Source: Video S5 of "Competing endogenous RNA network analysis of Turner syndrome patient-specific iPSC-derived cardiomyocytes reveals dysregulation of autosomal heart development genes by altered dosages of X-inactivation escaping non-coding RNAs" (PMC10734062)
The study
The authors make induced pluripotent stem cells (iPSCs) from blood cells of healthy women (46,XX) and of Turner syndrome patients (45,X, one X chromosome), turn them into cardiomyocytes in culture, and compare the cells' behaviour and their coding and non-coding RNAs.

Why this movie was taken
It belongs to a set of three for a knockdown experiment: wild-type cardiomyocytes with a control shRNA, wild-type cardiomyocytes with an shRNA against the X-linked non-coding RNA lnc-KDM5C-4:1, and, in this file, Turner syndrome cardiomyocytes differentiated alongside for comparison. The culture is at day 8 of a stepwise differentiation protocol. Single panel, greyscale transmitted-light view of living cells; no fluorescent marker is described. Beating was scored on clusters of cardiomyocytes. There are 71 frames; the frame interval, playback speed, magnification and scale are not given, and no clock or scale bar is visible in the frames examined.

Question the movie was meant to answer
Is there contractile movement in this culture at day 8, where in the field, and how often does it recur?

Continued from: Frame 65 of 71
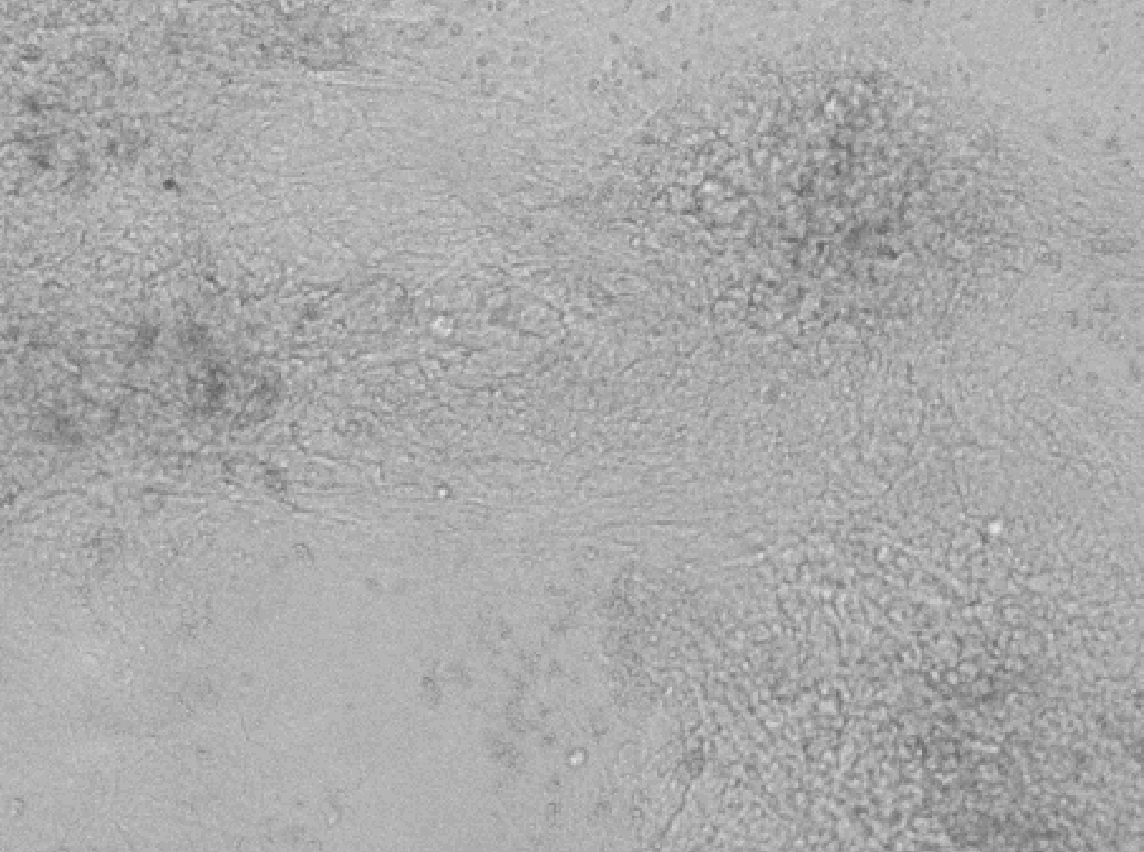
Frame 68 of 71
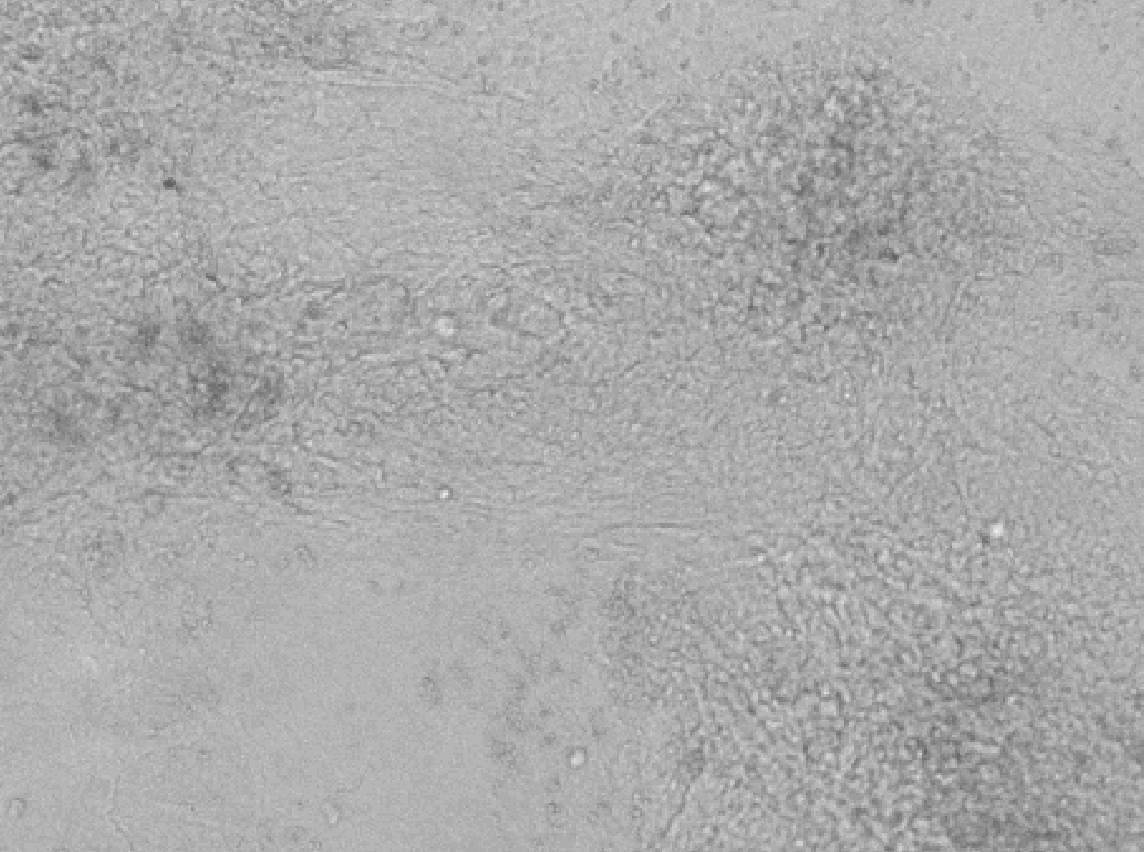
The sixth beat is held for about two more frames and then released. At frames 66 and 67 the upper mound remains about 6% smaller in area than at rest and the far-side mounds stay drawn in, with the first loosening visible in the sheet by frame 67. At frame 68 the upper mound has lost more than half of its shortening and the lower far-side mound about 70%, whereas the lower mound's lip is at its tightest.

The small body between the upper and lower mounds accordingly swings toward the lower mound. As at frames 13, 23, 43 and 57, that swing marks the upper mound letting go first. Shortening depth has stayed nearly constant from beat to beat, so the tissue recruits the same mounds each time without visible failure or fatigue. Probably calcium clearance follows the same order as activation, leaving the lower mound to relax last.

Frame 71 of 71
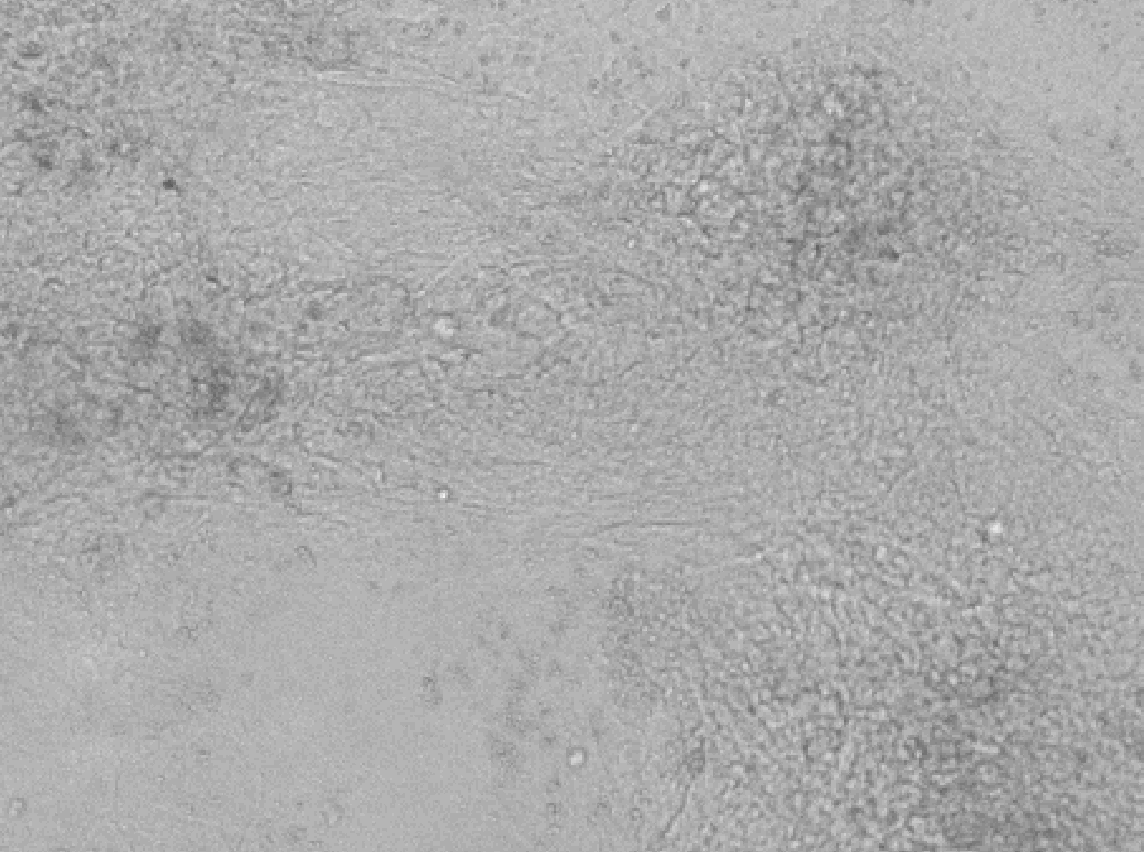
The lower mound lets go and the culture is at rest when the movie ends. At frame 69 the upper and far-side mounds are within about half a percent of their resting area, the lower mound's lip still holds a little, and by frame 70 nearly everything has returned. Only a faint residue fades by frame 71, again a quick release followed by a slow tail. Probably calcium has been cleared and matrix and cells have recoiled to their resting length.

Overall, this 45,X culture beats clearly and repeatedly at day 8. It makes six full contractions after the one already in progress at the start, and all four mounds take part: the far-side and upper mounds shorten most, and the lower mound weakly and about one frame late. Onsets recur every 9 to 13 frames. A rate in beats per minute needs the true frame interval, and the effect of the single X cannot be read from this movie alone.

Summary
By day 8, 45,X cells have built several thick mounds joined by a thinner, streaked sheet, and this tissue beats. The movie opens during a contraction, which is released by frame 4. Six full contractions follow, beginning at about frames 10, 19, 28, 39, 51 and 63 and released at about frames 13, 23, 33, 43, 57 and 68. At each peak, cells converge on the cores of the mounds. The upper mound loses about 6% of its projected area, the lower far-side mound about 5%, the upper far-side mound about 3.5% and the lower mound only 1 to 2%, while the tissue between the upper and lower mounds is stretched by about 3%. Shortening depth is nearly the same in every beat. Loose bodies on the thin area show no movement in time with the beat.

The lower mound shortens and releases about one frame after the others in most beats. When the upper mound lets go first, the tissue between them swings toward the lower mound, so that swing marks relaxation. Spontaneous depolarisation, calcium entry and release, and calcium removal are the known basis of such beating; only displacement is visible here.

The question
The movie answers yes. Contractile movement is present in all four mounds, strongest in the upper and far-side mounds, and the sheet is pulled between them. It recurs every 9 to 13 frames (intervals about 9.2, 8.9, 10.7, 13.0 and 11.5), with each contraction lasting about three to five frames at half height. The release at frame 33 and the onset at frame 39, and perhaps the release at frame 4, complete in one step across the whole field, so frames may be missing and timing is good to about one frame. Without a frame interval, no rate per minute follows.

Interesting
1. The far-side mounds lead. At frame 51 they are already shortening while the upper mound has barely begun and the lower mound has not moved. Excitation probably arrives from that side. I am confident of the order and unsure of the source, because motion in such sheets can start at several sites while one electrical wave crosses them (PMC7511828). Voltage or calcium imaging of the same field would decide.

2. The lower mound contracts weakly and late, and is first dragged toward the upper mound. It may hold fewer or less mature cardiomyocytes, or be coupled through a slow bridge. I am confident of the weakness and delay, unsure of the cause. Troponin T and connexin 43 staining of the same field would help.

3. Contractions stay at full depth for several frames, and later beats are spaced more widely. In the control-shRNA movie contractions last about two frames and recur about every eight; in the lnc-KDM5C-4:1 knockdown movie they last about four to seven frames and recur every 9 to 15, closer to this culture. This could reflect slower calcium handling, but the control was captured at a different image size, and equal frame intervals are not known. Confidence is low; timed recordings of several cultures per genotype are needed.

